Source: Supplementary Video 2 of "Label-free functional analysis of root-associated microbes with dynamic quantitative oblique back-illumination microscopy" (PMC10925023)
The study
The authors use a label-free quantitative phase method (qOBM) and its dynamic version (DqOBM) to study nitrogen-fixing bacteria in culture and on living Arabidopsis thaliana primary roots.

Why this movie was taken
It goes with an image of the elongation zone of an uncut wild-type root inoculated with Rahnella aquatilis (results text: 7 days after inoculation). The paper describes the field as an endodermal region of the root with bacteria just outside it. Right: grey time-lapse of qOBM phase, where contrast reflects refractive index (dry mass). Left: DqOBM map computed from how phase fluctuates over time at each pixel (about 0.1-4 Hz); colour bar from blue (low activity) to red (high activity). There is no fluorescent marker. The stated acquisition is 600 images at 8 Hz (75 s); playback is 30 fps. No clock is printed, and how movie frames map onto acquired images is unsure. Scale bar stated as 100 µm.

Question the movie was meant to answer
Where in and around the inoculated root does the phase signal fluctuate, and how does this relate to the bacteria?

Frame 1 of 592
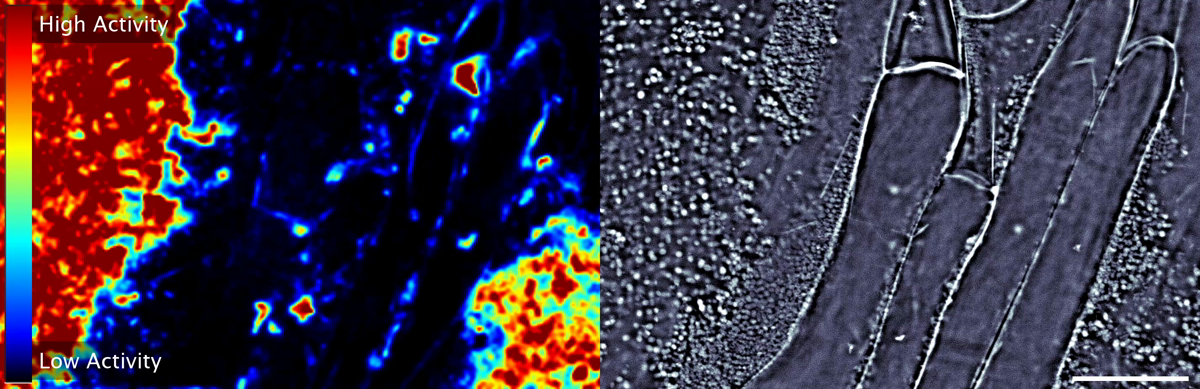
Long, living Arabidopsis root cells lie beside a dense population of *Rahnella aquatilis*, a nitrogen-fixing bacterium that can swim with flagella and feeds on carbon released by roots. The paper calls this root tissue endodermal, which I cannot confirm from shape alone. Each plant cell has bright, refractive side and end walls around a nearly featureless interior, probably a large central vacuole that presses the cytoplasm into a thin layer. One cell also has a bright strand across that interior, joined by a thinner thread to the side wall, probably a transvacuolar strand of cytoplasm. In Arabidopsis such strands are known to be highly mobile and to depend on actin (PMC4411111).

The experiment asks which parts move over about a second or less. The activity map sums fluctuations over a time window, so this single frame cannot show motion itself. Loosely spaced bacteria, far to one side of the root, fluctuate most strongly, while tightly packed cells nearer the root are mostly quiet, probably because they are attached or crowded. The opposite flank repeats the pattern: its packed layer against the wall is quiet, and the looser cells beyond it are active, though more mixed. Vacuole-like interiors are almost silent, except for a strong hotspot around the strand and others at small refractive particles; weak streaks follow some walls, consistent with streaming cytoplasm.

Swimming and Brownian jostling both raise this signal, so high activity does not by itself mean high metabolism or nitrogen fixation.

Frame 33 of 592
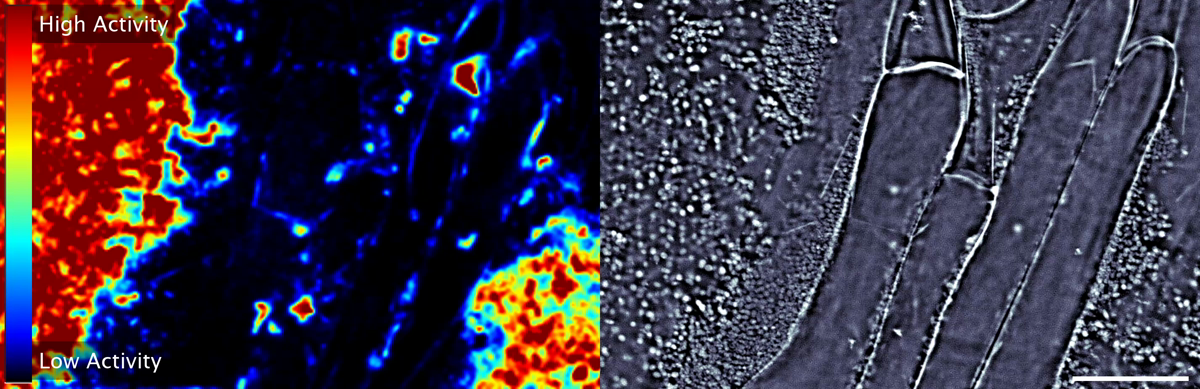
The loosely spaced *Rahnella* are moving, which directly supports the high activity mapped over them. Their arrangement changes repeatedly: one bright cluster bunches up, separates and then fades into scattered, dimmer cells, while other bacteria brighten nearby. Since phase contrast drops when a cell leaves the focal plane, they are probably moving in depth as well as sideways. From frame to frame the cells wander without keeping a direction, as diffusing bodies do, and no sustained run stands out. That favours Brownian jostling or stirring by neighbours, although very fast swimmers could escape notice at this frame rate.

Not everything in the loose zone moves: a patch of more than a dozen cells holds its arrangement while others pass around it, so it is probably an anchored microcolony. The closely packed bacteria nearer the root also keep almost the same mosaic right beside the mobile cells. That sharp difference over a short distance argues for local restraint, by attachment, crowding or probably a sticky matrix, although no matrix is visible. Being still does not make them metabolically inactive.

The root cell walls hold position, with no resolvable elongation, but a small refractive particle inside each of two root cells shifts slightly along its cell. The activity map does not visibly change, so it appears to be one time-summed result and cannot show activity rising or falling here.

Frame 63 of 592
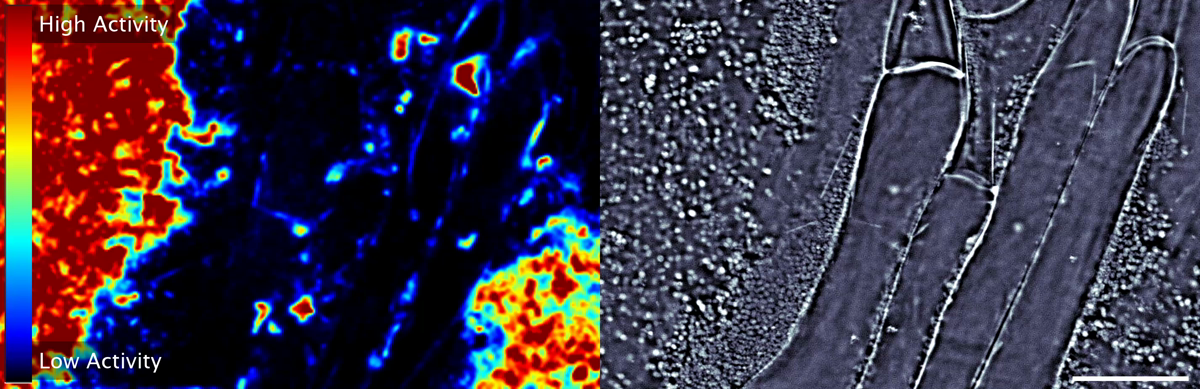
The loose *Rahnella* are not all moving in the same way. One small group goes from a few dim, strung-out cells to a bright, compact knot, probably as it rises into focus. It then stays together while its long axis turns from roughly across to nearly upright. Turning as a unit suggests cells stuck together or incompletely separated after division, though close neighbours carried by the same local flow could look similar. Meanwhile, isolated cells appear and disappear in the clear strip beside the packed bacteria, whereas a bright pair deeper in the mobile zone barely shifts.

High mapped activity therefore covers a mixture of travelling, rotating and nearly stationary cells, the last probably getting some of their signal from neighbours passing above or below. The packed bacteria keep their arrangement right up to their exposed edge, with no cell clearly leaving or joining, which favours adhesion over crowding alone.

Inside one root cell, the thin thread that joins the bright strand to the side wall comes loose from the strand's end. The strand itself stays in place, and so do the walls. Letting go at one end is what a transvacuolar strand under tension would do, and the map's strongest root hotspot lies here.

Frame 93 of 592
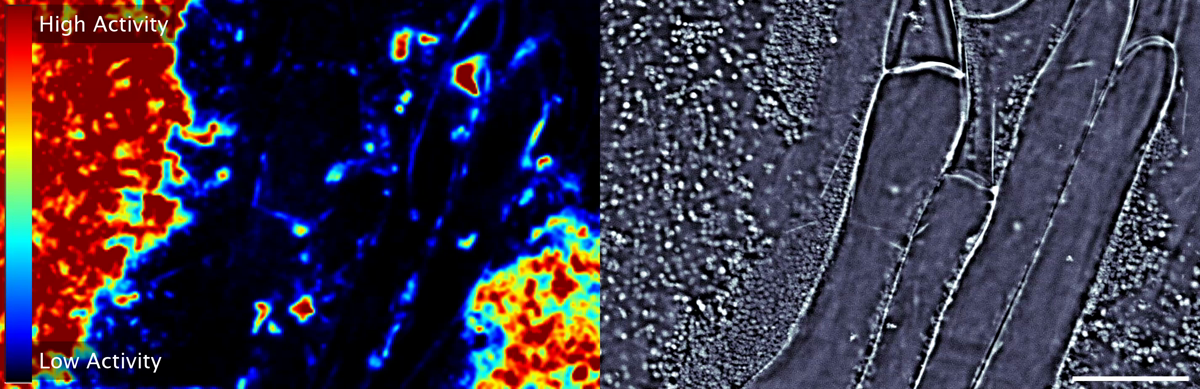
The compact *Rahnella* knot does not hold its form. It first resolves into several separate cells, then becomes a dim, open ring in nearly the same place. The group is probably tilting or sinking out of focus, or its cells are loosening. Either reading weakens my earlier suggestion that they are firmly stuck together. Because it barely travels, this looks more like jostling than directed swimming.

In the clear strip, one bright cell dims almost in place while another brightens nearby, so movement in depth again contributes to the mapped activity. By the end, some loose cells line up in short, curved rows, possibly chains left by incomplete separation, though chance alignment is possible.

Inside the root cell, the freed thread swings down toward the side wall, as a slack strand would when the wall's cytoplasm takes it back in. Small refractive particles within the two neighbouring root cells turn and change shape near mapped hotspots, shifting by up to about one bacterial width. They could be organelles or cytoplasm moved by the cell; bacteria above or below are less likely but not excluded. The packed bacteria and root walls keep their arrangement.

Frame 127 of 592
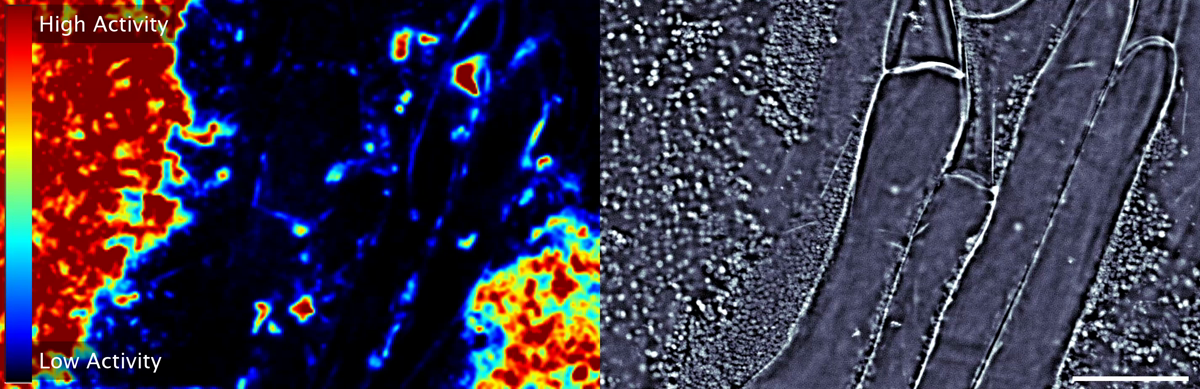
The *Rahnella* group I described as a ring is still together. It brightens again, closes into an elongated bunch, then turns from lying across to nearly upright, ending as a short, steep row. It made a similar turn earlier and has barely travelled, so the ring was probably the same group tilted or partly out of focus. That restores some support for loosely joined cells, as opposed to the loosening I suggested. Slow tumbling in place fits Brownian motion or stirring by neighbours better than directed swimming.

A slanting row of cells near the packed edge largely persists, making a chain more plausible there, whereas a steeper row breaks up, so some alignments are temporary. In the clear strip, a bright particle dims, recovers and fades at almost one spot, possibly a weakly held cell moving in depth.

The loose thread inside the root cell is absorbed into the layer along the side wall and is hardly visible by the end, while the strand it came from stays. The small particles in the two neighbouring root cells each shift by about one bacterial width, turning as they go. This is slow and local, so it shows that the cell contents move, but not bulk streaming. The packed bacteria and root walls remain fixed.

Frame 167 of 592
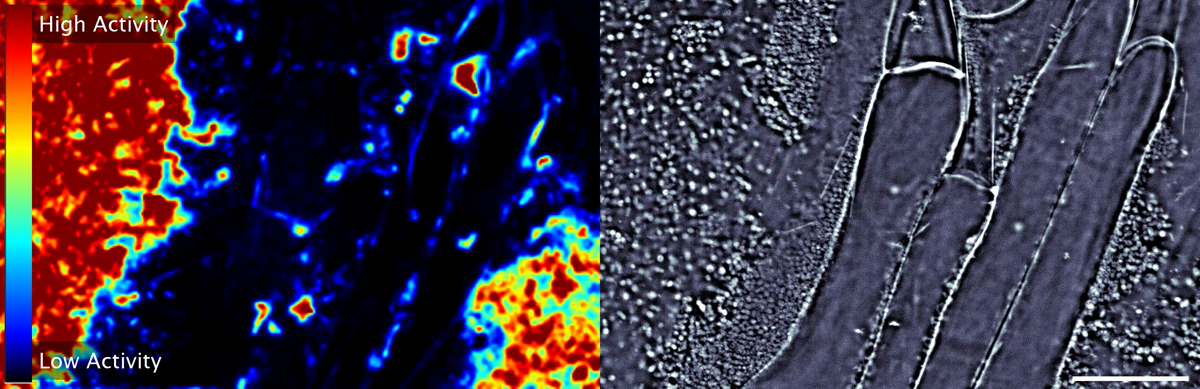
The persistent *Rahnella* group shows its make-up more clearly as it keeps tumbling. Its steep row folds into a bunch, then swings out as a short row of bright rods lying side by side, with their long axes across the row. It then breaks into a close cluster of rounder spots, probably rods tipped partly end-on or spaced slightly apart. Side-by-side packing corrects my suggestion of incomplete separation for this group, because rods that fail to part usually stay joined end to end. Weak sticking along their flanks fits better, by surface adhesins or a little matrix, neither of which is visible. The group again turns without travelling far.

A second bright clump deeper in the mobile zone stays almost in place, so "loose" bacteria include locally retained groups. More cells show in the clear strip by the end, arriving sideways or from another depth.

The packed bacteria and root walls hold still. Inside the root cells, the strand stays almost where it was and tilts only slightly, and the two small particles turn with little net travel, so the cell contents are in a quiet phase.

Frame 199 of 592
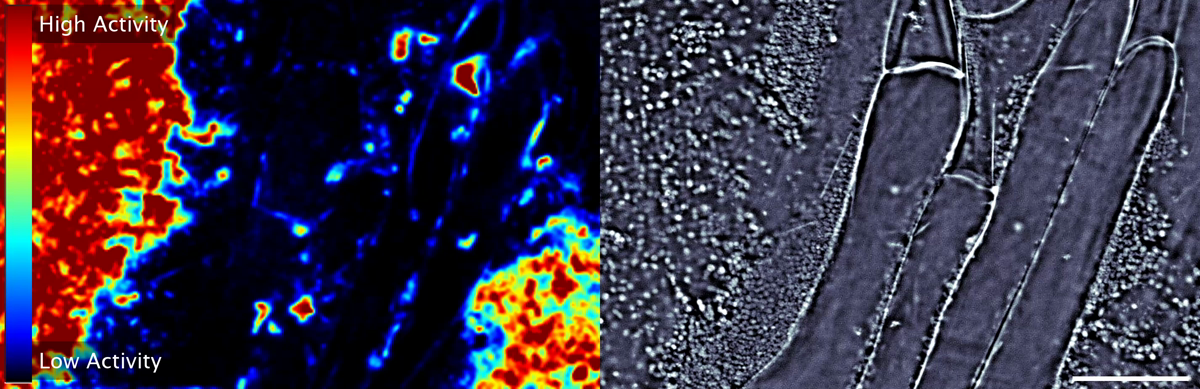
The persistent *Rahnella* group is changing its internal arrangement while its cells stay together. Its close cluster opens into a rosette, reorganises into two short rows of rounded spots, then opens again into a ring. The whole group shifts only slightly. The returning ring argues against lasting dispersal. Tumbling through focus could explain part of the sequence, but the changing spacing also suggests flexible contacts, so "side-by-side packing" was probably only one view of a loose group. Weak adhesion fits; the bonds themselves cannot be seen.

A bright neighbouring cell barely moves, and a small particle in the clear strip stays almost in place throughout. Such retention beside shifting cells suggests local tethering, possibly to a surface or matrix.

Packed bacteria and root walls hold still. Two small particles within root-cell outlines also keep their positions, which fits held organelles or overlying bacteria better than cargo being carried by streaming, though it does not rule out streaming elsewhere.

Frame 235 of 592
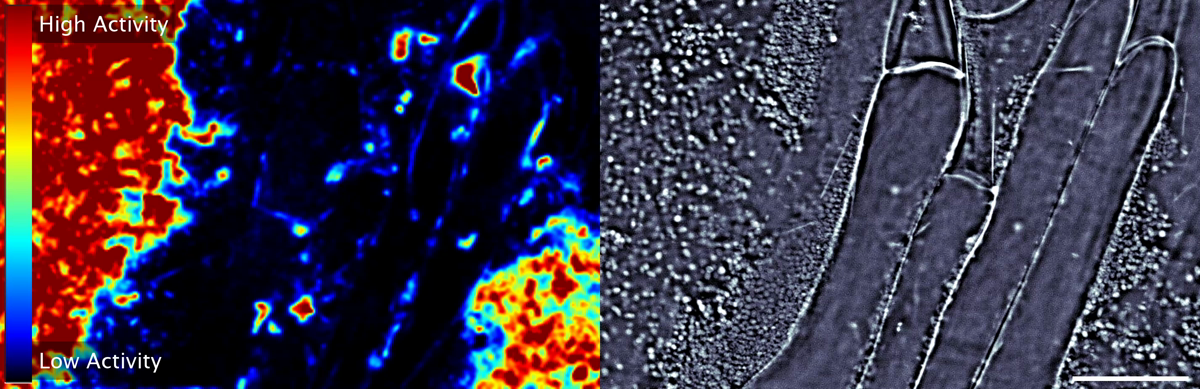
The *Rahnella* group is behaving like a weakly bound, flexible cluster that explores several shapes without dispersing. It draws into a steep bunch, opens to one side into an arc, narrows to a steep row, and ends compact again, hardly moving from its starting place. Because these shapes come and go in no consistent order, thermal jostling or stirring by neighbours explains them better than steady propulsion, though weak flagellar activity remains possible. Bright cells just below draw close enough to seem part of the arc, but I cannot tell whether they attach or only pass nearby.

A second, dimmer rosette deeper in the mobile zone also reshapes almost in place. One bright cell near the first group stays put throughout, and the slanting row by the packed edge persists, strengthening the chain interpretation. Restraint therefore probably varies from cell to cell within the highly active region.

Packed bacteria and root walls hold still, but the two particles within root-cell outlines move again after their pause. Each travels about one bacterial width or a little more, one along its cell and the other mostly across it while turning upright. Stop-and-go movement of this kind fits cytoplasm or organelles handled by the root cell's own motors, probably actin and myosin, which are not visible here.

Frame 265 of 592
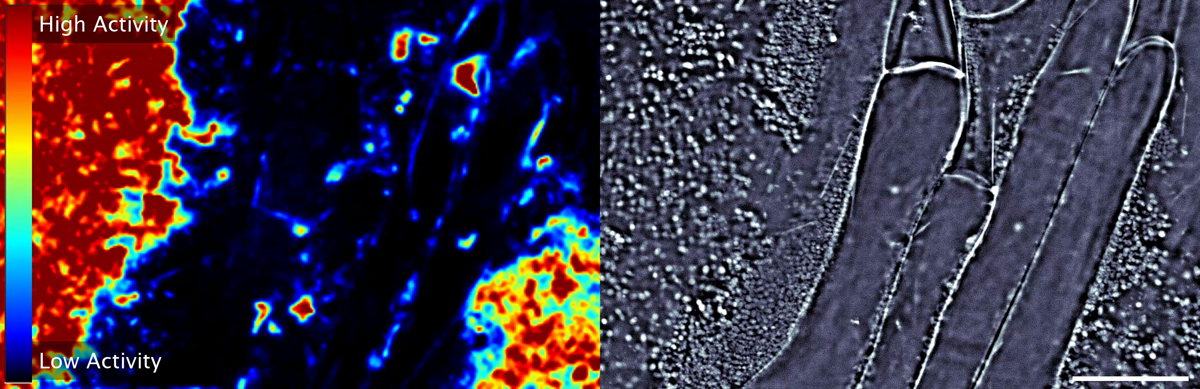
The *Rahnella* group completes another cycle of tightening and opening without dispersing. Its loose bunch draws into a bright, tight knot, then spreads into two short rows of rounded cells lying across, much like an arrangement it showed earlier. Revisiting old shapes while barely travelling fits cells that stay weakly bound but keep rearranging, with tumbling through focus probably adding to the change.

Neighbouring cells now fall into rough rows alongside it, perhaps through shared local flow or brief contacts, though chance alignment is possible. The deeper rosette and the slanting row near the packed edge both persist, but the row looks less distinct at the end. In the clear strip, a cell brightens and then holds its place, a pause compatible with weak attachment.

Within the root-cell outlines, particles near two mapped hotspots change appearance locally, so confined jiggling or turning could produce those hotspots without long-range streaming. Packed bacteria and root walls remain fixed.

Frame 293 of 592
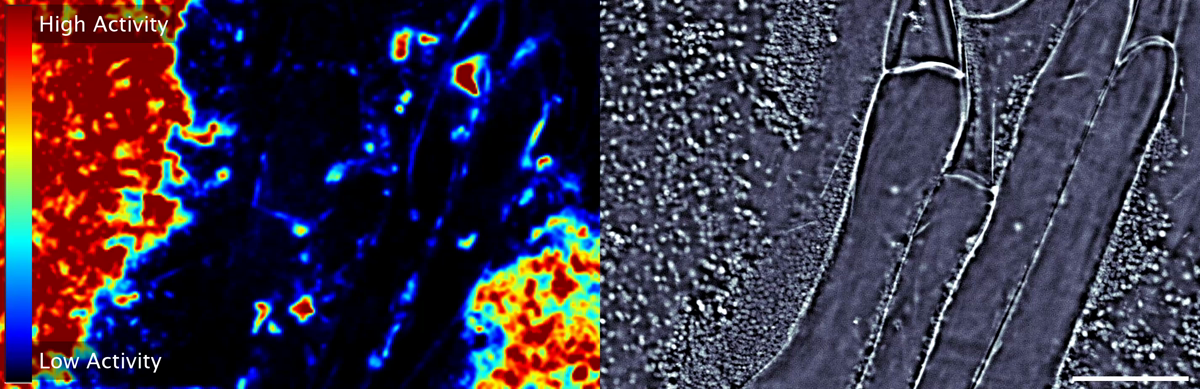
The *Rahnella* group keeps reshaping without coming apart. Its two rows draw into a small ring, loosen into dim, separate spots, gather again, and end as a slanting row almost where they began. Having reassembled after looking dispersed, these cells are probably still weakly bound, though dimming through focus may exaggerate the loosening.

Restraint persists elsewhere in the mobile population. The deeper rosette stays in place, and the slanting row by the packed edge regains its definition, so its earlier fading was probably defocus, not breakup. In the clear strip, the bright cell shifts slightly at first and then barely moves, while dimmer cells appear and shift beside it. A short tether fits that contrast better than stagnant fluid.

Inside one root cell, the refractive strand at the strongest hotspot begins to move steadily along the cell, by nearly one bacterial width, and tilts as it goes. Walls on both sides stay fixed, so this is not a shift of focus or of the root. A strand of cytoplasm crossing the vacuole is the likeliest identity; a filament lying over the cell cannot be excluded. The packed bacteria hold still.

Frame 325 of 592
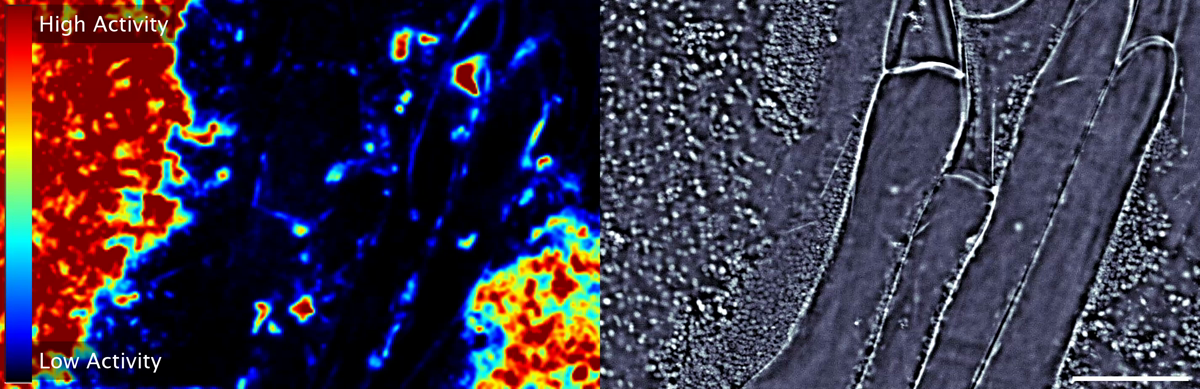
The persistent *Rahnella* group pulls itself together again. Its slanting row folds into a compact bunch, rounds into a tight rosette and ends as a small, steeper knot, still almost where it began. Repeated recovery from open shapes, with no travel, keeps weak binding the best explanation, although the links remain invisible. A row lying just below it loses its definition over the same interval, so that alignment was probably chance or brief contact.

The deeper rosette holds through most of the interval but is less distinct at the end, too briefly to separate loosening from defocus. In the clear strip, a retained bright cell changes from a round spot to a dimmer, elongated one. A rod tipping from partly end-on to flat would do this while staying anchored near one point, though a second cell moving in beside it could look similar.

Packed bacteria and root walls stay fixed, but the strand inside the root cell keeps sliding along the cell, by a little under one bacterial width. Continued travel in one direction suggests that its ends are being drawn through the cytoplasm at the cell's edge, and is less like thermal flexing in place.

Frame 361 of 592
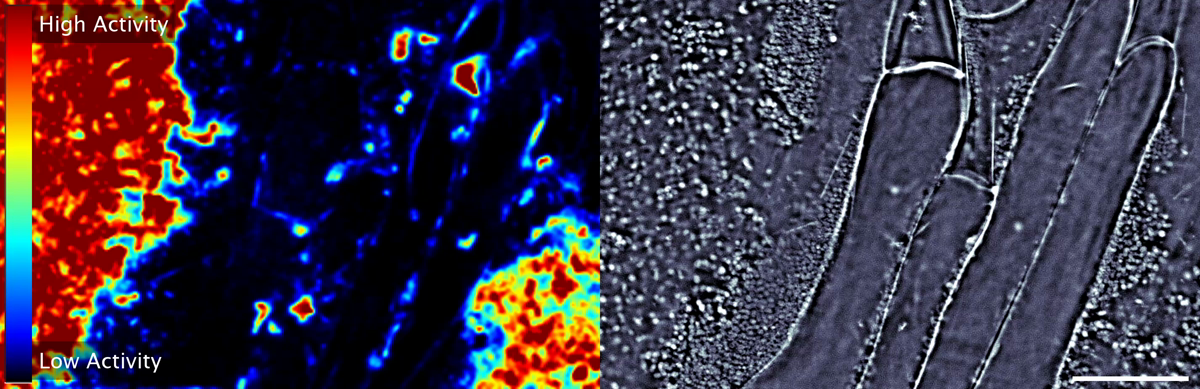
The *Rahnella* group shows how cells that go nowhere can still produce a strong activity signal. Its small knot opens into a loose ring, stretches into a slanting row, gathers partway and ends as a row again, beside a bright neighbour that hardly moves. If each movie frame is roughly one acquired image, these changes take about one to a few seconds, within the band the map measures. High activity here therefore need not mean dispersal or swimming. Weak binding with thermal jostling still fits best, although slight flagellar motion could add to it.

By the packed edge, part of the slanting row ends as a brighter, steeper, rod-like body, perhaps a cell turning into focus. The cell in the clear strip is hard to follow at first, then holds one spot, which still fits a tether.

The strand inside the root cell moves more than one bacterial width farther along the cell and begins to shorten, so its hotspot records a strand on the move. Farther along the same cell's side, a bulge on the wall that had been still starts to slide along it. Both fit cytoplasm being carried along the thin layer around the vacuole, the first sign here of directed transport at a wall. Packed bacteria and root walls stay fixed.

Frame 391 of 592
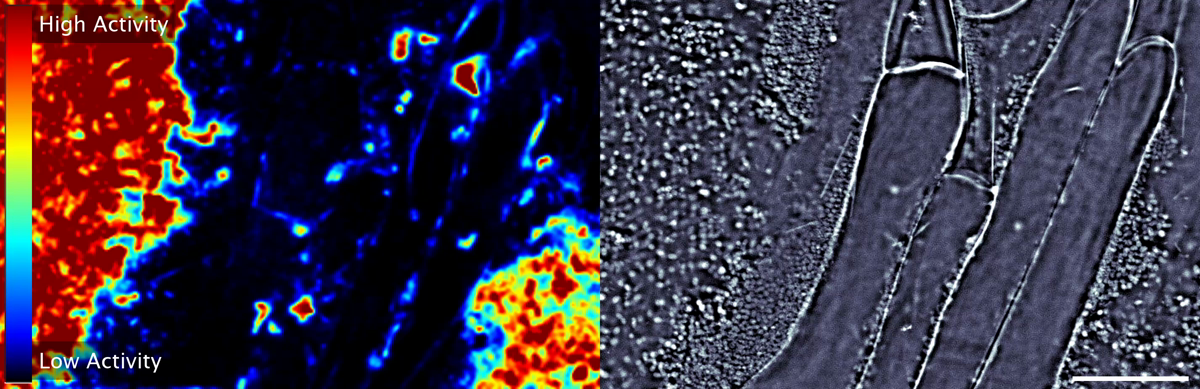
The bright neighbour of the persistent *Rahnella* group, which I had described as barely moving, now turns on the spot. It starts short and nearly upright, looks longer and tilted midway, then ends lying more across, without leaving its place. A rod or joined pair pivoting about a weak attachment would do this; one turn cannot separate thermal swivelling from slight flagellar torque. The group itself only loosens and tightens between ring-like forms.

Close to the clear strip, a lattice-like patch of dimmer cells and a short row of brighter ones both keep their places, and a single cell in the strip stays near one spot. The row and that cell lie where mapped activity falls off, so the boundary is probably a gradient of restraint, not a sharp switch from free to fixed.

In the root, the strand keeps travelling along its cell and shortens to about two-thirds of its starting length, and the bulge on the wall slides on. In a narrow root-cell outline, a particle long present near a mapped hotspot brightens and lengthens nearly in place, while its partner in the next cell fades from view, probably leaving focus. The root cells therefore show both directed transport and confined turning. Packed bacteria and root walls stay fixed.

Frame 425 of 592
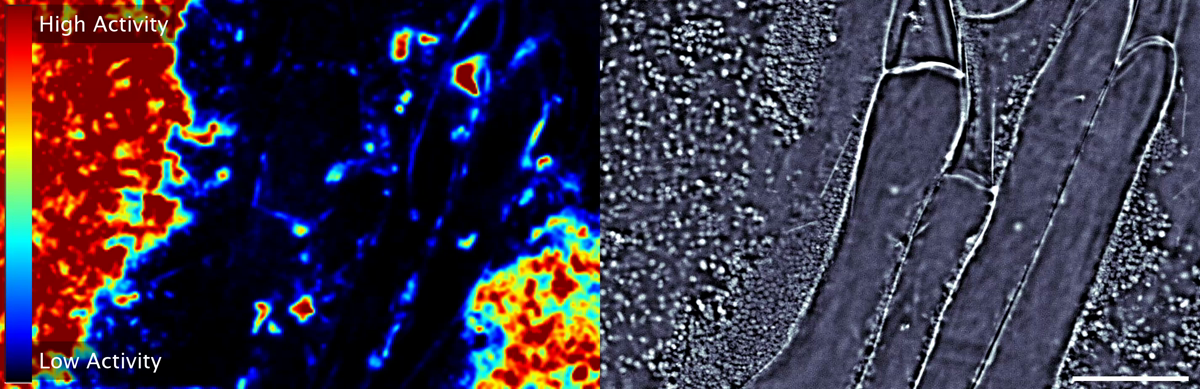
The bright neighbour of the persistent *Rahnella* group keeps pivoting in place. From lying across, it becomes longer and more steeply tilted midway, then partly swings back and ends shorter, as a rod tipping in depth would. Because it reverses, this motion resembles rotational jostling about a weak attachment more than steady flagellar rotation, though sparse sampling could hide extra turns. The group beside it only tightens and opens between a short row and a rosette, without dispersing.

Deeper in the mobile zone, other cells gather into a bright bunch that lengthens into a row and then looks scattered by the end. That gathering was probably a brief encounter or a passage through focus, so not every cluster is lasting.

The short row and single cell at the clear strip stay near their places, still consistent with restraint at that boundary. Inside the root cell, the strand moves faster, by about one and a half bacterial widths, and shrinks to a short remnant with a bright, rounded end. A strand losing its span this way is probably being drawn into a bead of cytoplasm. The wall bulge also keeps sliding, while the particle in the narrow cell changes shape with little travel. Packed bacteria and root walls hold still.

